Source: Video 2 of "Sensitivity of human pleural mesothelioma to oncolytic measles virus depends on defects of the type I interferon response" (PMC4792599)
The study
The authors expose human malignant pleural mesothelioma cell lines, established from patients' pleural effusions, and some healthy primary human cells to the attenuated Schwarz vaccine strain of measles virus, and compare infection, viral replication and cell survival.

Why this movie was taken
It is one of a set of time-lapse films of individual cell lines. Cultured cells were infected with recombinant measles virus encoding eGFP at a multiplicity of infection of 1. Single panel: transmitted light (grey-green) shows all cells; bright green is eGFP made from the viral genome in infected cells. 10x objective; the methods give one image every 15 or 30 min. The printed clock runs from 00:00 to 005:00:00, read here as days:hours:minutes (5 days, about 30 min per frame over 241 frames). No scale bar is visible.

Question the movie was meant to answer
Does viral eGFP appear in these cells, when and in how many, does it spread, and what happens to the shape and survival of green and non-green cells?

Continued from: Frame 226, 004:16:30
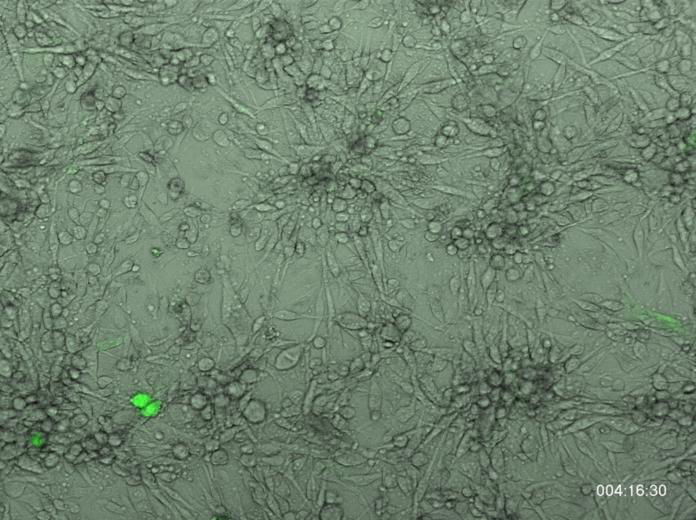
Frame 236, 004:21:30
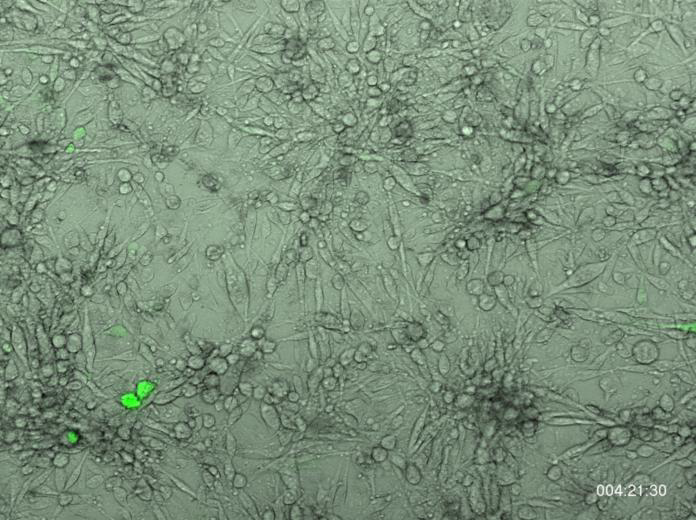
Infected cells remain scattered, and the brightest pair clearly survives rounding. Its two cells pivot around one another, become angular by 115 h and merge in outline at about 116 h. By 117:30 they are again two cells with a narrow contact, so close contact explains the merged phase better than fusion. The weakly positive cell above them shortens, then respreads into a triangle, so it too is alive.

At upper left, a second cell becomes positive by 114:30, about two cell widths above the first, and the two brighten and draw together by 117:30. They begin apart, so they did not arise by division in this interval. A broad, faint cell higher up also turns positive from about 113:30. Late expression in neighbours or arrival could explain this small group; local spread is possible but not established. The tiny compact body left of centre fades, which supports death with eGFP loss, although thinning would also dim it. The dark positive body in the lower-left clump shifts steadily rightward, perhaps carried by traction.

Non-green cells disperse the central aggregate's dark core and draw the right-hand cluster into a denser band of elongated cells, while still covering most of the substrate. Aggregation remains reversible, without clear syncytia or widespread killing.

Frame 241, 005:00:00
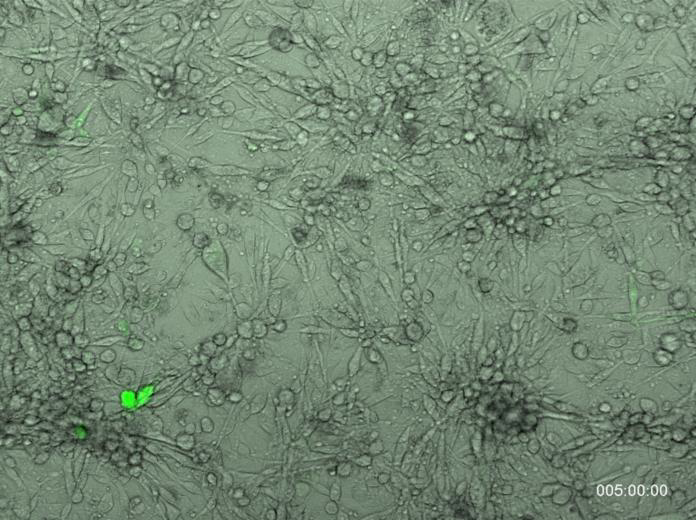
Infection ends sparse and patchy, with most of the culture alive and no clear eGFP. The brightest pair remains two cells with a narrow contact, one compact and one elongated, further evidence against complete fusion. The two positive bodies at upper left draw close by 118:30, then form a thin spindle with a small body below it from 119 h. These cells are probably stretching, and spread isn't established. At far right, a weakly positive cell lengthens into a long, thin spindle, so it is alive too. The triangular cell above the bright pair instead shrinks to a small spot, by retraction or death, and the dark body in the lower-left clump dims, as expected of a remnant.

Non-green cells draw a short central strand together by 119:30, then part it again, still adherent and contractile.

Over five days, few cells permitted strong viral expression, some probably died, and no clear syncytium or spreading front formed. Poor entry or an interferon-type block could explain this; eGFP alone cannot distinguish them.

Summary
In these mesothelioma cells, probably Meso52, the measles virus must enter, transcribe its RNA genome and make eGFP before infection shows. None glowed at 00:00. The first faint signal came at about 14 h, and separate sites followed from 21 h, so entry or replication differed widely between cells. Infected cells kept crawling, stretching and contracting for days. Some then ended: one rounded cell lost its eGFP by 41 h and left granular material, a spindle recoiled at 44 h into a granular remnant that broke up from 71 h, and the longest-expressing cell rounded up at 97 h and lost its signal within an hour around 109 h, probably by rupture, though detachment is possible. New cells brightened late, including a spindle from about 58:30 and a sister pair born by division at 96:30 to 97 h, so sparse infection persisted without a spreading front. Meanwhile, cells without detectable eGFP pulled one another into clumps and cords by adhesion and traction. The central cord broke at about 92:30, and other aggregates also loosened. At 120 h living cells still covered most of the substrate.

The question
The movie answers partly. Viral eGFP clearly appears, from about 14 h, but in only about 7 to 12 distinguishable objects at a time (40 h, 60:30, 95:30 and 120 h), far below the roughly 63% of cells expected to receive virus. Another culture filmed in the same set carries eGFP over roughly ten times more of its area and accumulates many dead-looking cells, so low infection is not general to the set. Late positive cells allow limited spread, but no expanding focus or clear syncytium forms; slow primary infection, inheritance at division or arrival from outside the field could explain them. Green cells change shape reversibly, and some probably die. Most non-green cells remain spread and contractile at 120 h, although some bleb or fragment and others divide. Without an uninfected control or a death marker, the movie cannot assign those deaths to virus or exclude infection below detection.

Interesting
1. Viral expression coexists with contractility and early infection with mitosis. The brightest cell reshaped itself for over two days before its final rounding at 97 h, and a cell with barely detectable eGFP divided into two daughters that then brightened more than tenfold. Slow replication or delayed death signalling could explain this. I am confident of the reshaping and division, less so of the death. Track single cells with a caspase reporter and a membrane-integrity dye.

2. Close contact rarely yields new infection. The spindle entered a crowded clump by about 88 h without clearly igniting it; the pair that appeared nearby is one divided cell, not two new infections. Neighbours may lack receptor or be protected by interferon, or H and F may be scarce. In other mesothelioma lines, entry of the related Edmonston vaccine strain depends on CD46 and not nectin-4, and low CD46 density is reported to limit cell fusion [PMC5609906]. Confidence in weak local spread is moderate. Stain CD46, H and F, block interferon signalling with ruxolitinib, and count new positive neighbours.

3. Cells without detectable eGFP repeatedly build and dismantle aggregates, suggesting a shifting balance between traction and adhesion. I am confident of the remodelling, but not of its cause. Crowding or secreted signals may contribute. Compare uninfected cultures, then inhibit myosin II or block cadherins.

